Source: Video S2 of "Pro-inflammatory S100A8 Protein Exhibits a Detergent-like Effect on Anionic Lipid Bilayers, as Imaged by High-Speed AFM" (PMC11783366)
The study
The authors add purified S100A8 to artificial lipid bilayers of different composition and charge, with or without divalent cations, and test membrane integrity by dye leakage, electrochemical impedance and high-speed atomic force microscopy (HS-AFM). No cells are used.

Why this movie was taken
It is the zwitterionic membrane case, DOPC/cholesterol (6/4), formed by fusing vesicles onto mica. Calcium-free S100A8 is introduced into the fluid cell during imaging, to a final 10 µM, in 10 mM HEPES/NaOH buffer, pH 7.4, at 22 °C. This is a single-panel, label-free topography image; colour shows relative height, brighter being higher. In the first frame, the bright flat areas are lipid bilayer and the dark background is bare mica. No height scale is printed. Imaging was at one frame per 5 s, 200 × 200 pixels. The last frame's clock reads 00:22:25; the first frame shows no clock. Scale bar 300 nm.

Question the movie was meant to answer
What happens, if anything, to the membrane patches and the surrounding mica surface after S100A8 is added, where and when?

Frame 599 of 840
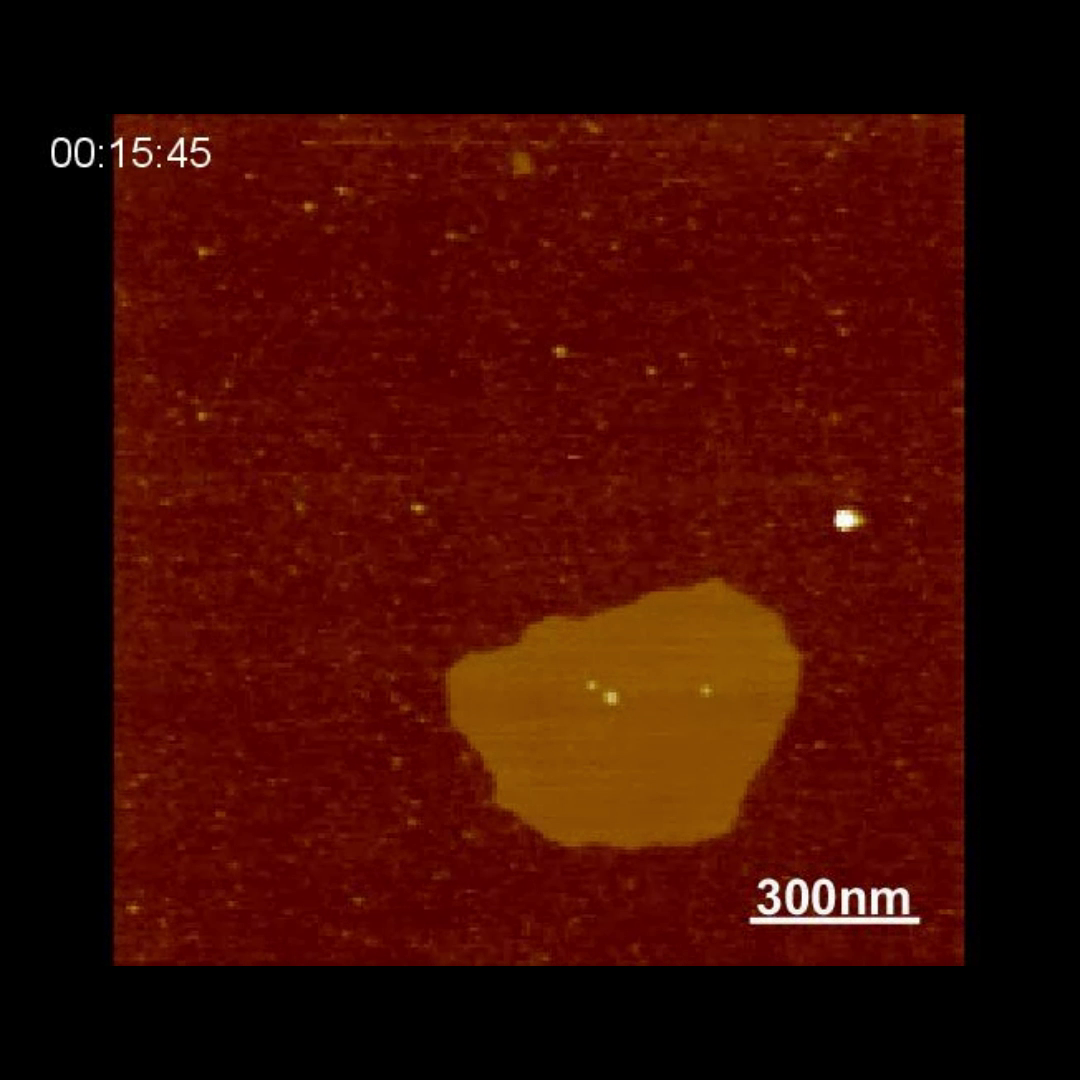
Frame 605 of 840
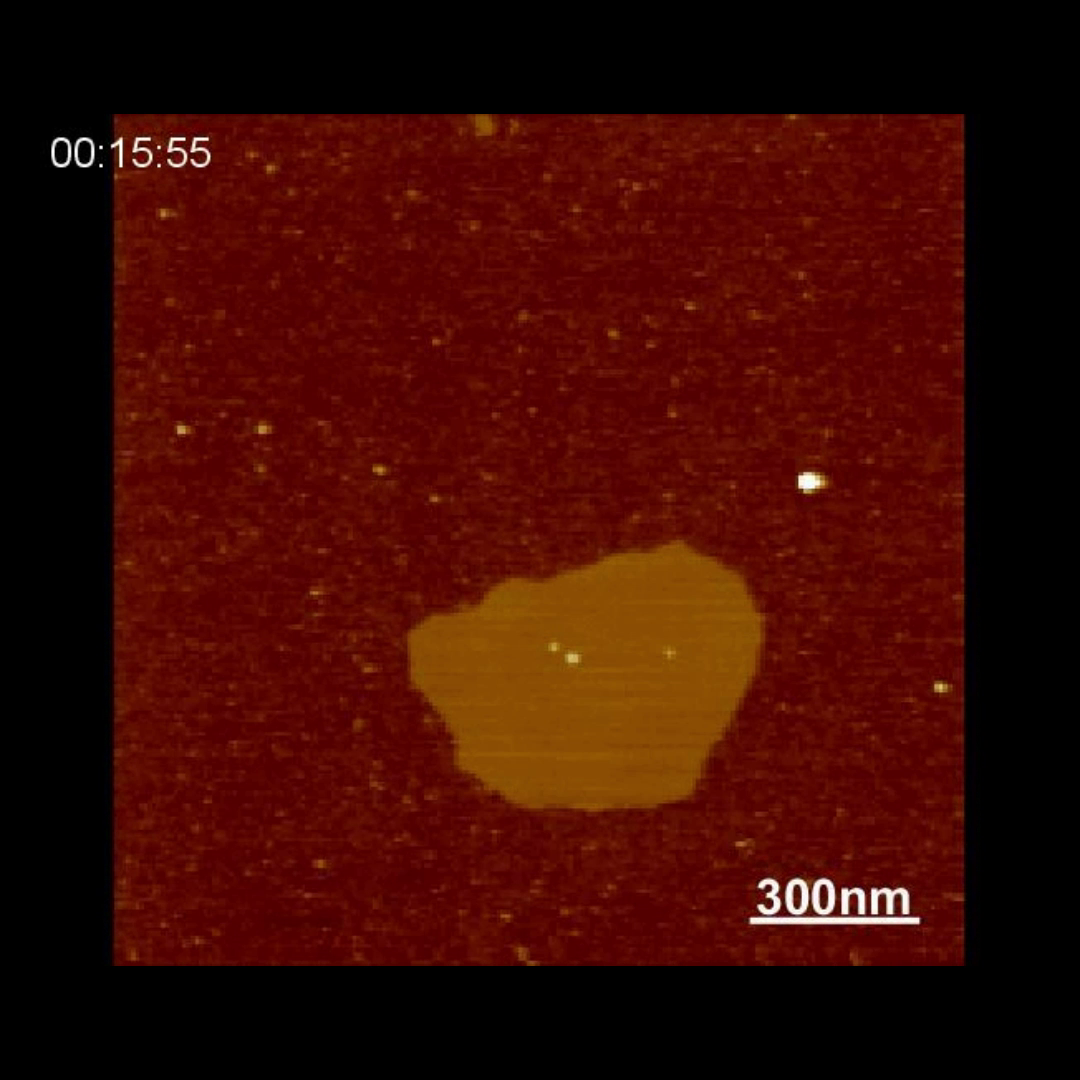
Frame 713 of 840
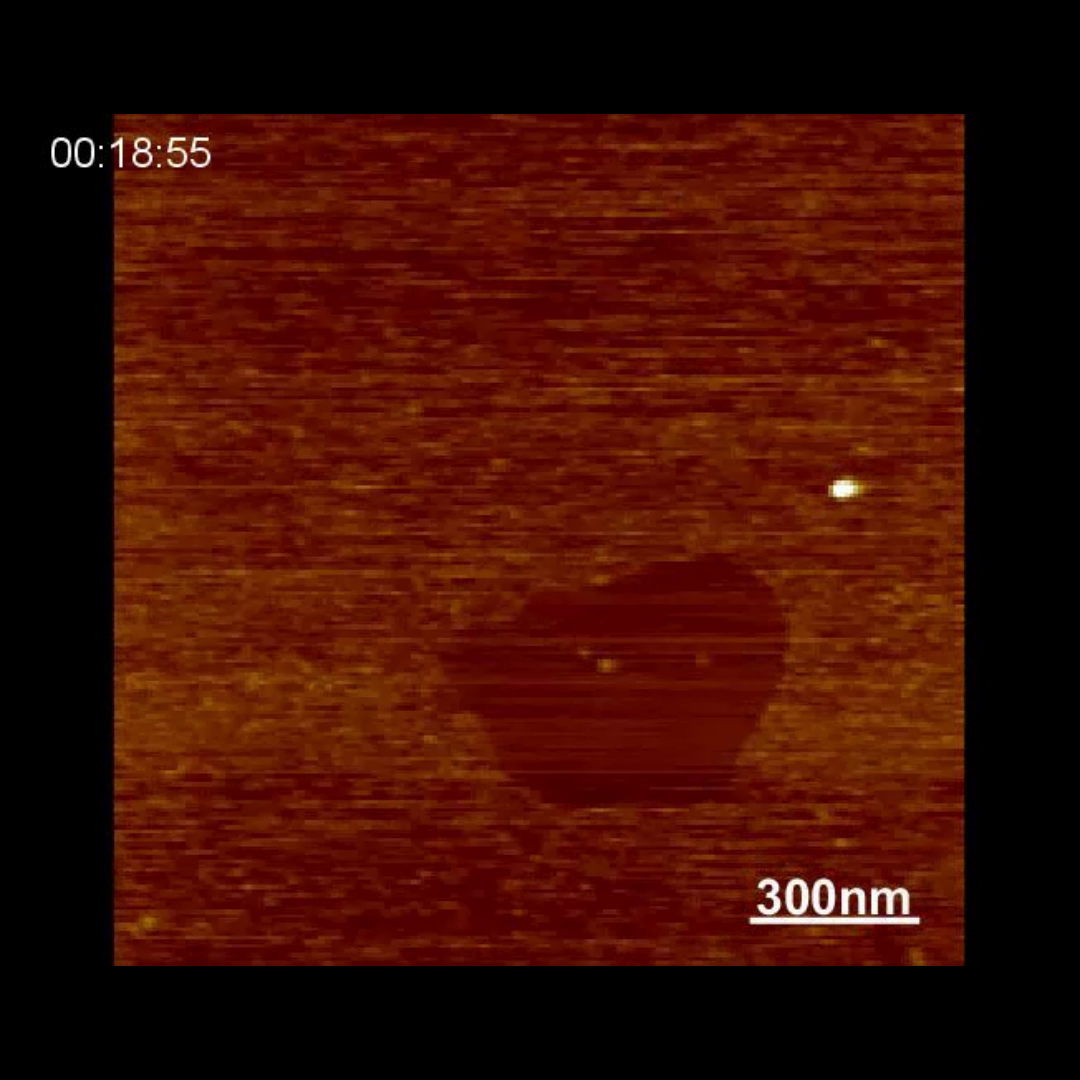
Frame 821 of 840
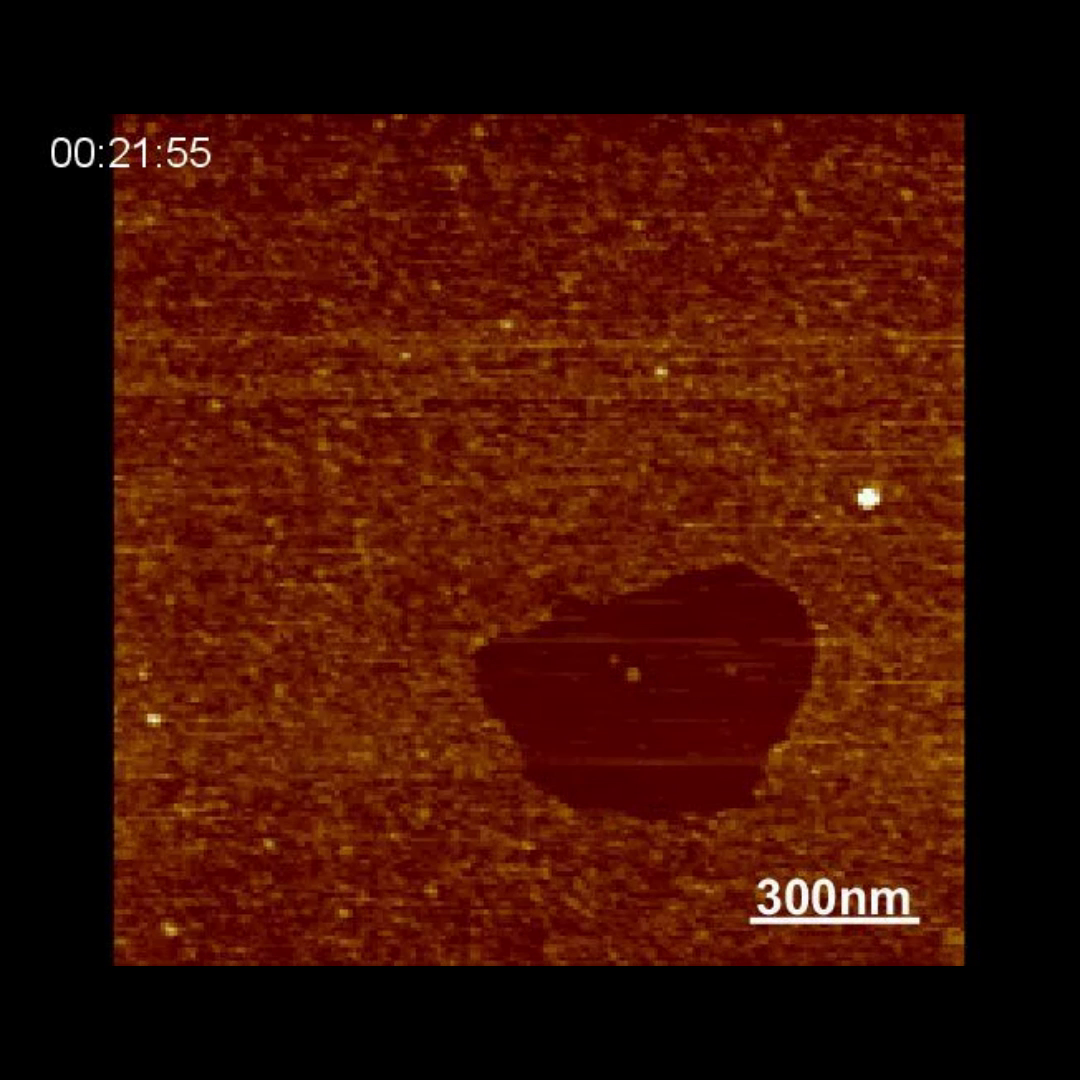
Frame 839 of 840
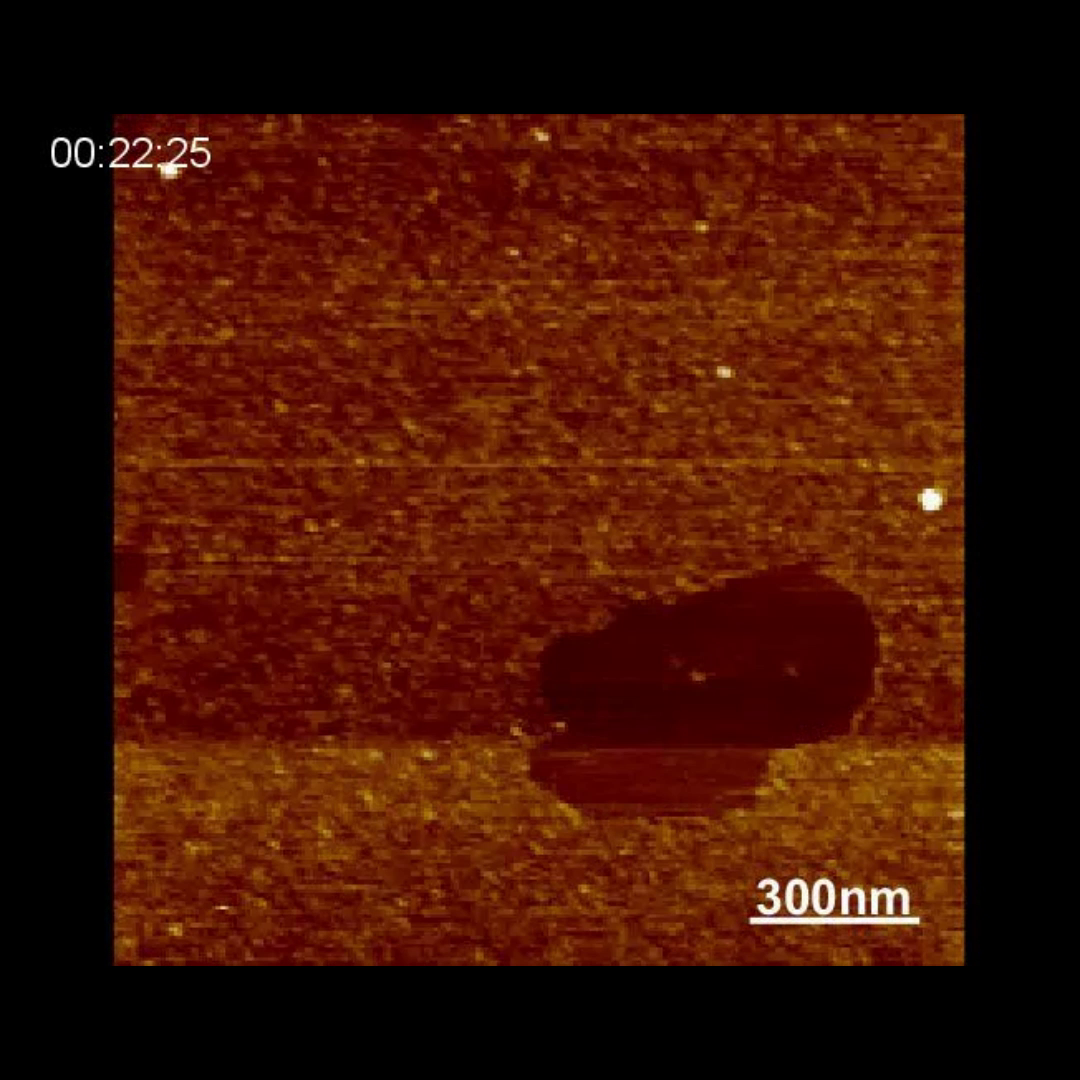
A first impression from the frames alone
The mica surface rises level with and then above the neutral bilayer, while the bilayer stays as a smooth, grain-free area. Seen: at 16:25 the patch is clearly above the mica. By about 17:45 the two are nearly level, and from 18:25 to the end the patch looks lower. Its outline and three particles persist, so it is not a hole left by dissolved lipid. A whole-scan height offset cannot reverse the order. Inference: a layer, probably S100A8, becomes thicker than one bilayer on mica. That would need stacking, upright packing or calcium-free oligomers. Alternatives: the tip compresses the soft bilayer more than the deposit, or the apparent step contains an electrostatic part. It is established that apparent AFM step heights between differently charged surfaces shift with double-layer forces at low salt. The stated buffer is only 10 mM HEPES, and protein would change the charge of the mica and perhaps of the tip. The background predicts none of this.

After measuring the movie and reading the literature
Protein coating on mica outgrows the lipid patch
After S100A8 is added, the bare mica around one neutral lipid patch becomes grainy and ends up looking about 2 nm higher than the patch, a reversal the authors already plot in Figure 4B.

Several tests this claim needs cannot be run from these files: there is no protein-free movie, no change of force or salt, and no scratched window. The reversal is seen; its cause and the film's thickness are inferred, for one patch in one movie.

The neutral DOPC/cholesterol patch begins as a plateau above mica and ends as a smooth depression in a grainy field. On shared scan rows the step is +99 colour units before injection, +43 at frame 623, zero near 665 and -30 at the end. From frame 695 onward mica is higher in over 99% of 980 row bands from 49 scans, on both sides of the patch. Calibrated on the paper's 6.8 nm start, this gives 3.4 and -2.1 nm where the paper prints 3.5 and 2.3 nm. Scan-line offsets move patch and mica together and leave the step unchanged. The outline persists and the main particle keeps its height above the patch, so the patch is not a hole and the contrast was not simply reduced.

The simplest reading is that S100A8 coats mica and leaves the neutral membrane face bare. The step also shrinks, without reversing, in two of the three other movies; the third is too short. Figure 4B already shows the reversed profile from this movie, and the text attributes it to protein accumulating as protrusions around the membrane. The observation is correct but not new.

Some measurements do not fit simple growth. Half the step disappears while mica roughness falls from 7.9 to 5.6 units. The step drops from 94.5 to 78 across one acquisition interruption, and by another 10 in the next minute; Video S4 has a similar jump. A blob on mica gains height over the patch, though saturation limits that test. Tip or feedback state may therefore contribute to absolute heights.

A film thicker than one bilayer is thus only partly supported. Literally, 6.8 plus 2.3 nm is about two dimers. But another study measured 3.6-4.0 nm for DOPC-containing bilayers, which would reduce the film to about 6 nm. Electrostatics would be expected to act in the opposite direction (inference), so I rate it low.

What remains is a technical caution about step heights. The finding is ordinary adsorption on an exposed charged substrate, reported and plotted by the authors, and I score it low.

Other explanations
1. Tip or feedback contribution (lipid compressed more than the coat, or tip state changed at restarts). About 50% likely to contribute, about 15% to be the main cause. For: jump at the restart here and in S4; blob gains height over the patch. Against: on-patch particles keep their height, and most of the loss is gradual between interruptions. Not testable without force data.
2. Double-layer force at 10 mM HEPES. About 5% as main cause. For: low salt. Against, by inference only: a negative tip over negative mica should make bare mica look too high, so masking its charge would raise the step; a protein-coated tip could change this. It does not explain the graining.
3. Bilayer thinning or leaflet loss. About 4%. For: the paper reports 0.9 nm-deep defects in DOPS membranes; blob result. Against: the patch stays uniform with no internal boundary, and thinning alone cannot put the patch below mica.
4. Line offset, flattening, display rescaling or gain. Below 2%. Offsets move both surfaces together; positive gain cannot change sign, and particle contrast on the patch is kept.
5. Lipid dissolved, leaving a hole in the protein layer. Below 3%. Against: outline and particles persist.

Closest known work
PMC11783366 (opened): nearest; the same movie, same reversal plotted, same cause given. Left as new: only the time course of the step, including its drop across interruptions, which is a technical caution.
PMC9417262 (opened in part): tau K18 dissolves zwitterionic bilayers from edges and accumulates on bare mica without lipid, but not on mica exposed beside DOPC-DPPC bilayers; bilayer heights 3.6-4.0 nm. No reversal in the passages read.
PMC12735085 (opened in part): Pep-1 erodes zwitterionic patches from their edges; raised rims and ridges, no coat above the bilayer in the passages read.
PMC11066842 (opened in part): S100A8 spherical aggregates averaging 4.7 nm, but after 65 h at 37 °C, dried, on APTES-mica.
PMC5384297 (opened in part): polypeptide aggregation on naked mica, low compared with anionic lipid.

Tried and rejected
Bright mica blob as an internal height reference: about 65 units above the patch in frames 325-349, at least 178 late. It saturates the colour scale and its early trace is blurred, so it decides nothing, but it does not favour pure mica growth. First on-patch particle tracker lost its target; replaced by segment-wise tracking checked on overlays. Fixed-box step in S1 was spoiled by drift and line noise; the published profile was used. A small dark flat area entering at the left of frame 839 has about the patch level (63-79 against about 62), in one scan only, unidentified. Searches for apparent bilayer height errors and for protein layers taller than bilayer patches gave no direct match.

